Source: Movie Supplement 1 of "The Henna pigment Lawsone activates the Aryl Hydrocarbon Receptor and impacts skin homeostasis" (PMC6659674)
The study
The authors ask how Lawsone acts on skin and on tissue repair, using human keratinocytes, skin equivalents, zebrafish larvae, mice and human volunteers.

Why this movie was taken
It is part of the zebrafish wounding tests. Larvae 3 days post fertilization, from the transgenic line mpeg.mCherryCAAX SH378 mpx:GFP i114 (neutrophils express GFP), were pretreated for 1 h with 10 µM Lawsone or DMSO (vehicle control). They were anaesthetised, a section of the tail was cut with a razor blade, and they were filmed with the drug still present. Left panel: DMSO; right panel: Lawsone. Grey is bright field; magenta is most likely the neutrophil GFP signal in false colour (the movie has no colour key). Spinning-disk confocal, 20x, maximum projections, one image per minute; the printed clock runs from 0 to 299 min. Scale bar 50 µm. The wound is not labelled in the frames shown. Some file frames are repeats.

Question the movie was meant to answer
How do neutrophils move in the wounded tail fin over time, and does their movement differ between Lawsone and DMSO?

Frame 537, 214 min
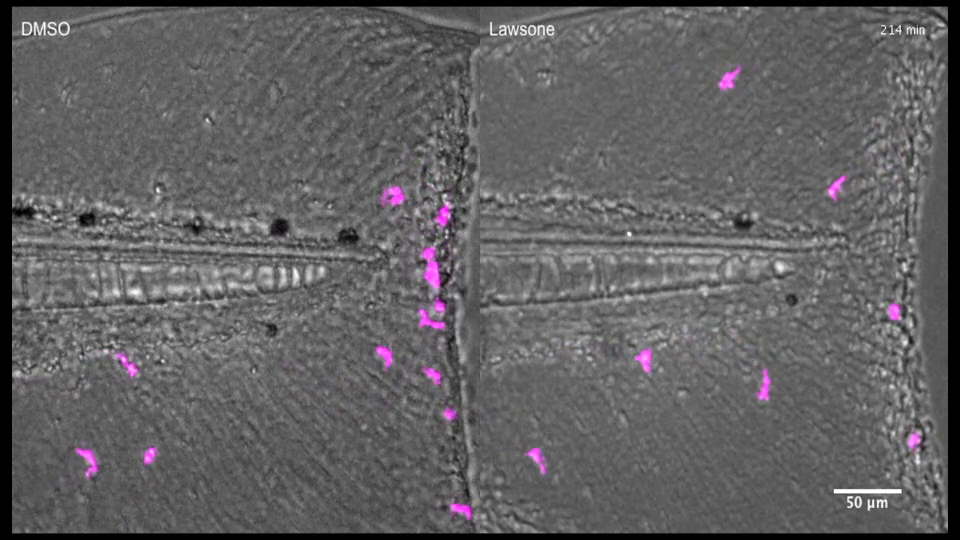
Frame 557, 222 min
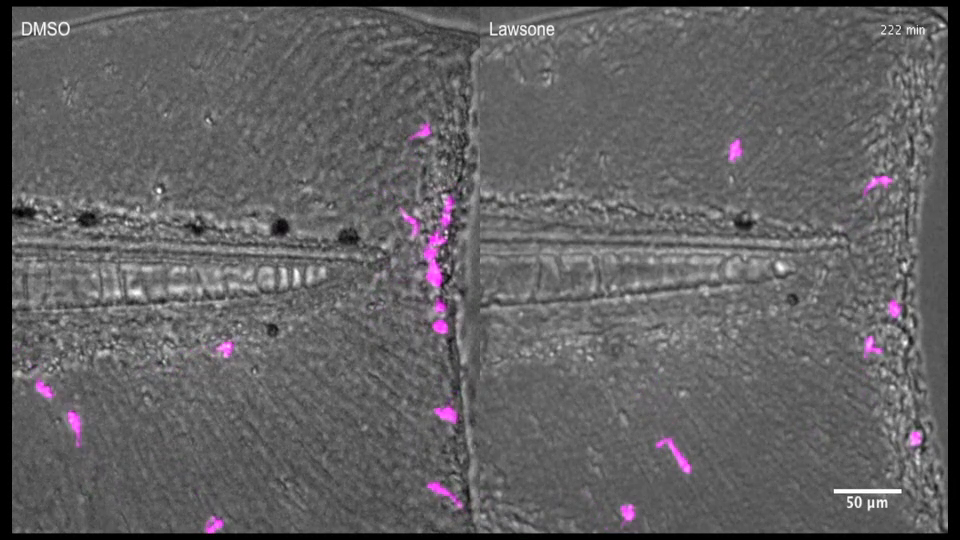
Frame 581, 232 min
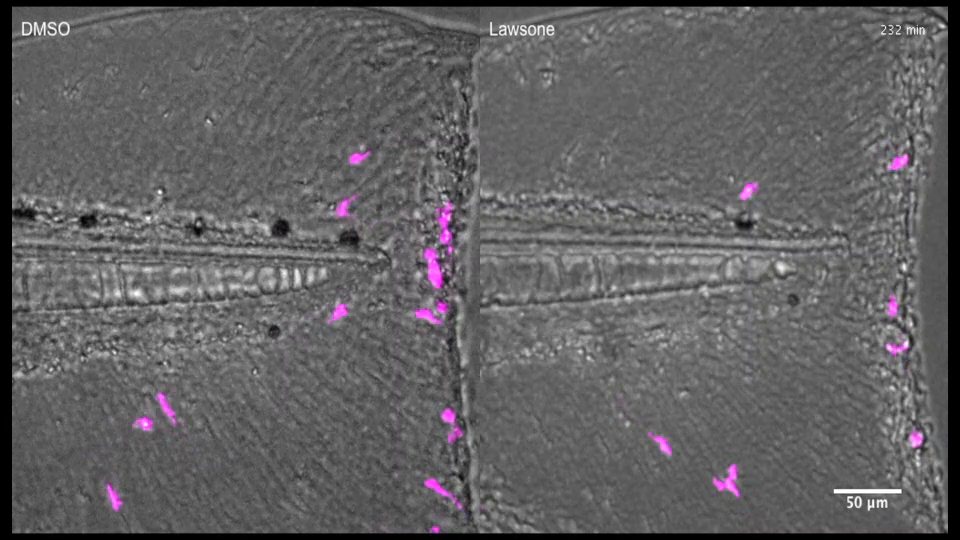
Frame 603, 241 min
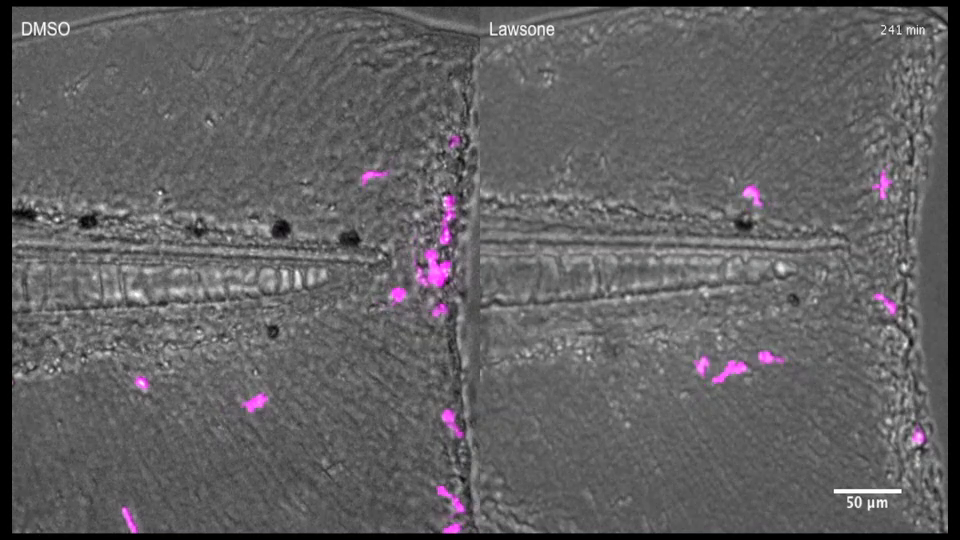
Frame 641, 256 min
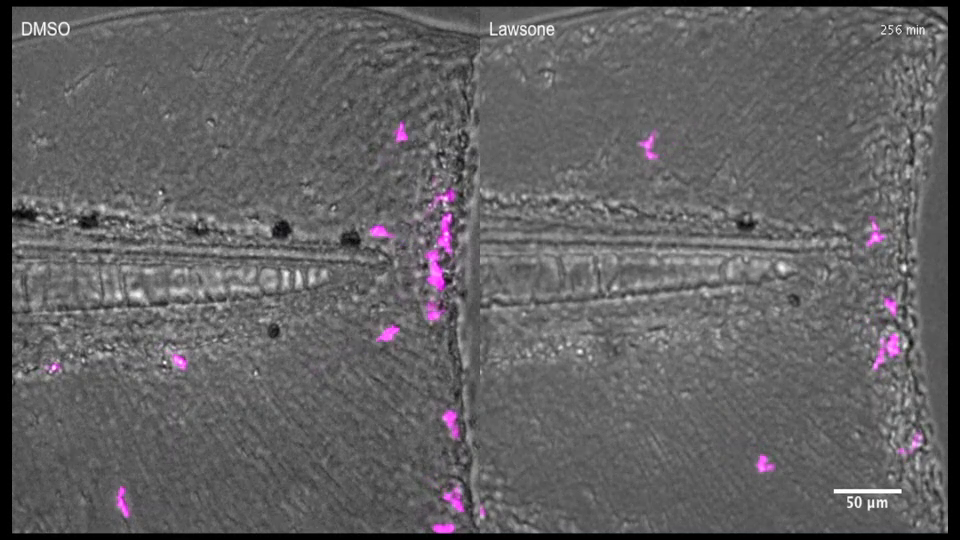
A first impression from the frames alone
The visible Lawsone neutrophil pool stays at seven for about 85 min while cells keep shuttling between fin and cut. Seen in the sheets: I count seven neutrophils in essentially every sampled view from 213 to 299 min, allowing for overlaps, although cells repeatedly reach and leave the cut. Counts were about six at 153-162 min, five just after one lost its label near 170 min, six by 179 min and seven by 213 min, with no obvious exit from the field. The DMSO pool keeps growing over the same late period, from roughly 13-14 to about twenty. Inference: late refilling of the Lawsone wound is recycling of a nearly closed local pool, and the late difference from DMSO lies in net inflow. Note-by-note readings of recruitment and loss did not separate these. Balanced entries and exits between sampled views remain possible.

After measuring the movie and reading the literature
Seven Lawsone neutrophils; half the late arrivals are first visits
In the last hour and a half of one Lawsone-treated fish the same seven neutrophils stay in view, and only about half of their arrivals at the cut are return visits, the rest being first visits by cells that had walked into view one to two hours earlier.

The wider claim could not be tested: there is one larva per condition, no second movie, a narrow field and unequal starting numbers (one neutrophil in view against about seven). What follows describes one fish.

The count is correct. At full one-minute sampling, 81 of 90 late Lawsone frames contain exactly seven neutrophils. The exceptions examined are contacts, dimming, a split or a border speck. No cell walks fully into or out of view. The earlier sequence six, five, six, seven is also right, including one signal lost at 170-171 min and entries at 174 and 207-208 min.

Movement to and from the cut is real, but its reading needs narrowing. With one pair of distance limits I score six arrivals and six departures, each by four of seven cells. Other limits give four to eight arrivals and one to eight departures, so many trips are short. Tracing the cells backwards, three of the six arrivals are first visits by cells that entered the field at 151, 174 and 207 min and had been far from the cut until 210 min; three are returns. Contacts leave some identities uncertain. Late refilling is therefore a mixture of delayed first arrival and return, not recycling alone.

Nor is the pool shown to be closed. Cells touch the bottom border and come back, and a fragment, probably of an eighth neutrophil, stays at the left border for about 16 minutes. The lull in entries would be unusual only if its place had been fixed beforehand; a gap that long somewhere in the movie is unremarkable.

DMSO does gain cells while Lawsone does not: labelled area grows by a third, both near and away from the cut, whereas the Lawsone gain at the cut is matched by a fall elsewhere. Yet the area near the cut grows by a similar fraction in both, and long-lasting DMSO clusters at the cut suggest that arrest differs as well. Net inflow is part of the contrast, not all of it.

The paper reports patrolling without arrest and plots looping tracks in Fig. 4C; Figure Supplement 4 gives only the scheme for this assay. I found no census. The nearest opened work, PMC3413999, already separates recruitment from redistribution at tail wounds by photoconversion. What is left as new is a small ledger for one Lawsone larva. Any effect of Lawsone on supply is untested.

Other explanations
1. Cancelling entries and exits between sampled views: rejected at one-minute sampling for complete crossings; about 0.05 left for a swap at the bottom border or in depth.
2. Overlaps hiding a changing count: contacts are in the interior and resolve to the same number; about 0.03.
3. Delayed first arrivals of cells that entered earlier, rather than recycling: supported for 3 of 6 arrivals.
4. Chance lull, or small neutrophil reserve in this larva (1 neutrophil at 0 min against about 7 in DMSO): not excluded, about 0.6.
5. Lawsone stops the supply: DMSO keeps gaining, but one unmatched larva each and a post hoc window; about 0.1.
6. Display threshold artefact: one cut cell fades and returns, but single gains and losses are registered; about 0.03.
7. The late difference from DMSO lies in net inflow: partly. Inflow differs, but DMSO also shows long static bands of cells at the cut, so arrest seems to differ too; no DMSO departure rate was obtained.

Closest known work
Nearest: PMC3413999 (opened in passages). Photoconverted neutrophils at zebrafish tail transection separate cells already at the wound from new recruits; recruitment continues after 4 h and departure is better modelled as diffusion. Same: separating redistribution from inflow. Differs: no Lawsone, better labelling, more larvae. Left as new: only the census of one Lawsone larva.
PMC6659674 (opened in passages): same assay and patrolling; no census.
PMC6856356 (opened in passages): Cxcr2 bidirectional motility against Cxcr1 clustering; different wound and genetics.
PMC7604347 (opened in passages): local then distal recruitment, tail-fin neutrophil peak at 6 h, so DMSO gain to 5 h is expected.
PMC4661044 (opened in passages): reverse-migrated cells respond to a second insult.
PMC6684839 (opened in passages): CXCR4 retention.
PMC8298094, PMC7372224 (search openings only): swarming.

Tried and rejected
Rejected: cancelling complete crossings and hidden overlaps; a closed pool; all refilling being recycling. Against my own reading: departures fall to 1 with wider thresholds; identities at contacts are uncertain; equal fractional growth at both cuts; constant-rate tests give opposing answers by choice of window. Plain nearest-neighbour tracking broke at contacts. A DMSO wound ledger was not possible in crowded clusters; area by zone was used. Side note, single event, not scored: after a cut cell lost its signal at 170-171 min, its neighbour moved about 37 um to the same spot within about 3 min.

